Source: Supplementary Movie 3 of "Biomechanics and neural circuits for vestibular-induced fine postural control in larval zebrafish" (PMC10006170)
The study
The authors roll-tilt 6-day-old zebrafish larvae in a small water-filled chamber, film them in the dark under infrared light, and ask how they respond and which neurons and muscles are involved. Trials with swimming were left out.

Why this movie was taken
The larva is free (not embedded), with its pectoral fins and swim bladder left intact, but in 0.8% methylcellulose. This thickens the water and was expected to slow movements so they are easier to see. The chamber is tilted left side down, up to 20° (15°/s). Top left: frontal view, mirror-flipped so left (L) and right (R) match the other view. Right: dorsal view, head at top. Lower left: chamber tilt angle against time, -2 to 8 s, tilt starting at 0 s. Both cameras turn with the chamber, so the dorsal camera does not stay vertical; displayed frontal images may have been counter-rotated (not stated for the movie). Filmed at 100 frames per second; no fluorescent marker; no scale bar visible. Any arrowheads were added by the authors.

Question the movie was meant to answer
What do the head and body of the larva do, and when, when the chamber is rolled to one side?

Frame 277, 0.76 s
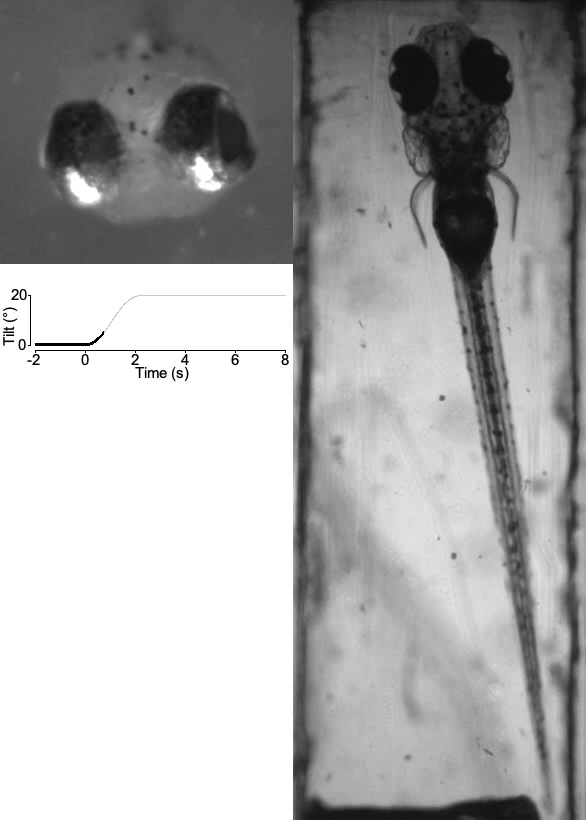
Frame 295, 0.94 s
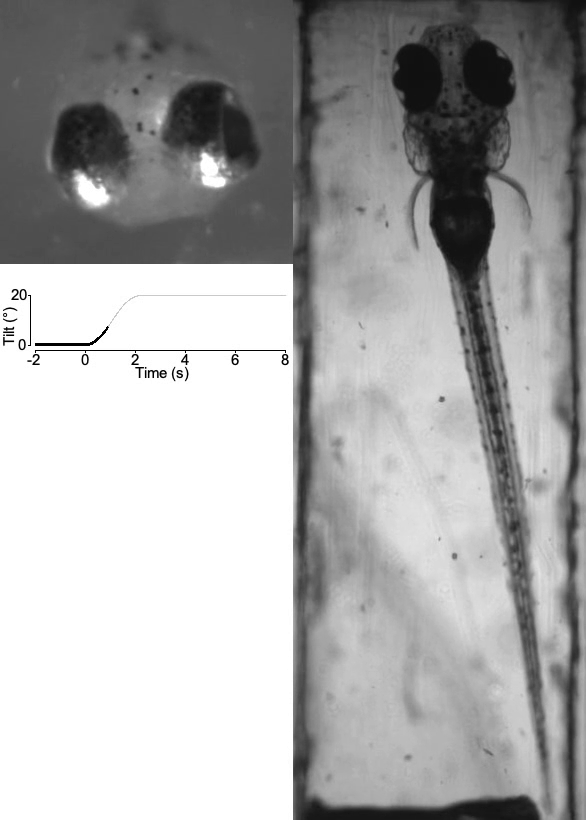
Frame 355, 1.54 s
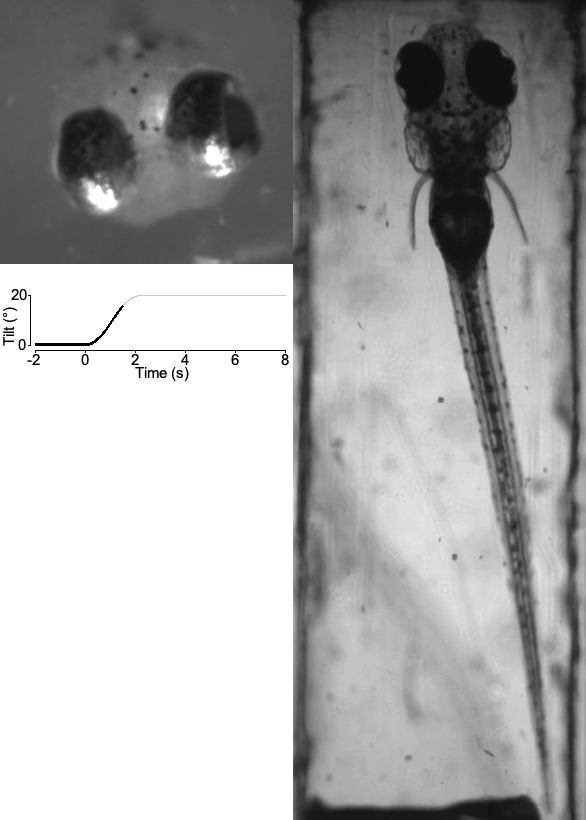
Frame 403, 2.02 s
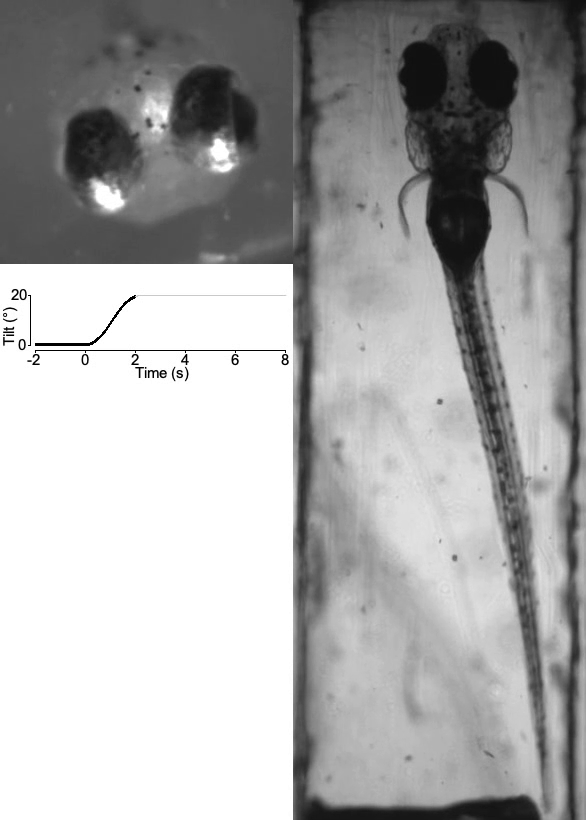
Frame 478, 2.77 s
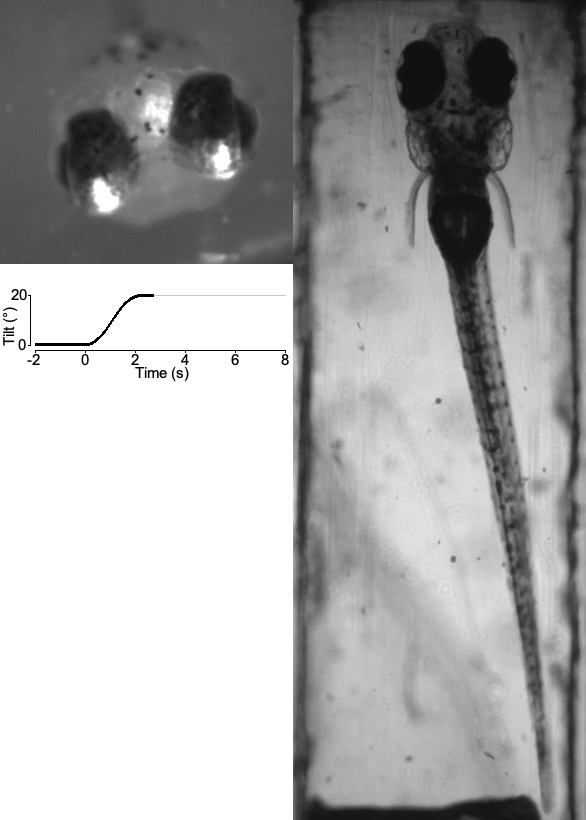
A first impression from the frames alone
Bend deepens in steps that coincide with fin bursts, including left-right alternation without a body wave. Frames and notes: the bend does not simply follow the smooth chamber ramp. It rises in steps at about 0.76-0.88, 1.15-1.35, 1.5-1.7 and 1.9-2.2 s, each with a run of rapid fin strokes, some alternating, while the tail makes no swimming wave. Before the tilt the fins made only single joint strokes. Inference: a pulsed descending command may reach fin and one-sided trunk motor pools together, so posture could be adjusted in discrete events like swim bouts with the tail rhythm suppressed. Mechanical coupling of fin strokes to the trunk is an alternative.

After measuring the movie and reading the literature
Righting bend deepens in time with fin bursts
In one baby zebrafish in thick water, and less clearly in one in ordinary water, the small body bend made when the fish is rolled deepens in steps that accompany four pectoral fin bursts, but whether the fins push the bend, the nervous system times both, or they merely coincide is untested.

The evidence against a strict link comes first. In this trial a shift test does not show that fin motion and bend speed coincide beyond chance (p=0.38), and the bladder-deflated fish, with strong fin bursts, shows no locking (p=0.94). No motor nerve was recorded and each condition has one trial, so cause is untested.

What is seen is clear. As the chamber rolled left side down, the righting bend rose in four stages to 14.3°, stalling between the first three, with 0.05° measurement noise. Four of four stages came with a burst of pectoral fin strokes. In at least one burst the fins alternated, while fast sideways motion along the trunk stayed below a quarter of a pixel, so no swimming wave was visible. The first reader's observation holds. One addition: the fins already beat about every half second before the tilt and kept doing so afterwards; during the ramp the beats lengthened into bursts.

The fish in ordinary water repeats it: four of four ramp bursts gained bend, with borderline shift tests (p=0.054 and 0.038). That makes one of four other movies.

Do fins push the body? Timing is mixed. Across eight bursts in the two fish, the bend began before the fins in six, the trunk angle in seven and the head angle in four. In Movie 1, 1.5° accumulated before fin onset at 1.69 s. Yet the largest step in each movie came mostly after fin onset, and quick jumps of 0.6-0.8° followed strokes. Fin-removed and head-embedded fish, the latter with nearly still fins, bent without a clear staircase, as mechanical pushing predicts. Against pushing alone, strokes after the tilt added no bend, though they were shorter. Some bend also accrued in the gaps between bursts.

A shared, partly pulsed drive remains the single likeliest reading (0.4), with mechanical pushing (0.3) and coincidence (0.25) close behind.

The paper plots this exact trial and the staircase is visible in Fig. 1e, while other trials vary. Its text mentions rhythmic fin movements and shows they are not needed for recovery; nothing I opened relates their timing to the bend. The nearest known result is fin activity during one-sided J-turn bends, without alternation; vestibular fin-body coordination is known in climbing bouts. What is left as new is such coordination in a non-swimming postural bend, in two fish. The deciding tests are onset order over the authors' many intact and fin-removed trials, and paired fin and trunk nerve recordings during roll.

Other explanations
1. Mechanical: fin strokes push the head and bladder. About 0.3. For: the largest step of each movie comes mostly after fin onset (main 3.2° at 0.74 s to about 7.4° at 0.88 s; Movie 1 1.1° at 0.79 s, 3.3° by 0.9 s); jumps of +0.8° (1.18-1.20 s, main) and +0.6° (1.16-1.18 s, Movie 1) follow strokes; no clear staircase without fins or with still fins. Against: 1.5° gained before any fin motion at 1.69 s in Movie 1, and about 0.9° before burst 3 in the main movie; post-tilt strokes add nothing, though they are shorter.
2. Coincidence of a regular fin beat with an uneven reflex. About 0.25. For: p=0.38, Movie 5 p=0.94, a bend rise without fins in Movie 1, bend gain in gaps; Fig. 1g shows a shoulder in embedded fish. Against: 8 of 8 ramp bursts in the two bladder-intact, fin-intact movies gain bend.
3. Bend triggers fins. Under 0.05. For: bend leads in 6 of 8. Against: fins keep the beat with no changing bend.
4. Viewing artefact of roll. Under 0.05, except for the last step: frontal roll jumps at 2.0-2.1 s. Against: head moves right, bladder left, caudal angle nearly fixed; the authors plot the same steps.

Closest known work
Nearest: PMC3281131 (opened in passages). In larval J-turns fins are always active with a one-sided tail bend, in unison or one fin, never alternating; alternation belongs to slow swimming with tail beats. Left as new: fin bursts, at least one alternating, during a one-sided postural bend without a visible tail wave.
PMC6783269 (opened in passages): vestibular-dependent fin-body coordination in climbing swim bouts, modelled with a mutual command. Differs: pitch axis and swimming.
PMC10006170 (source, opened in passages and figures): same trial and staircase plotted, fin rhythm mentioned, not linked.
PMC4097112 (abstract opening only): respiratory and locomotor roles of larval fins.

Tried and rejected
First fin tracker locked onto the bladder edge; replaced by masked motion energy. Two-eye head tracking failed in Movies 2 and 5 with false jumps; replaced by one-eye tracking. Chamber-tilt digitisation failed on axis text and was not used. Shift test failed in the main movie and Movie 5. Normal-speed parts of Movies 1 and 2 were too coarse for fin timing. Onset order was not measured in Movies 2, 4 or 5. Fin-stump motion in Movie 2 and tail contact with the wall were not tested. My earlier wording that the bend starts first in most bursts is now narrowed to counts.

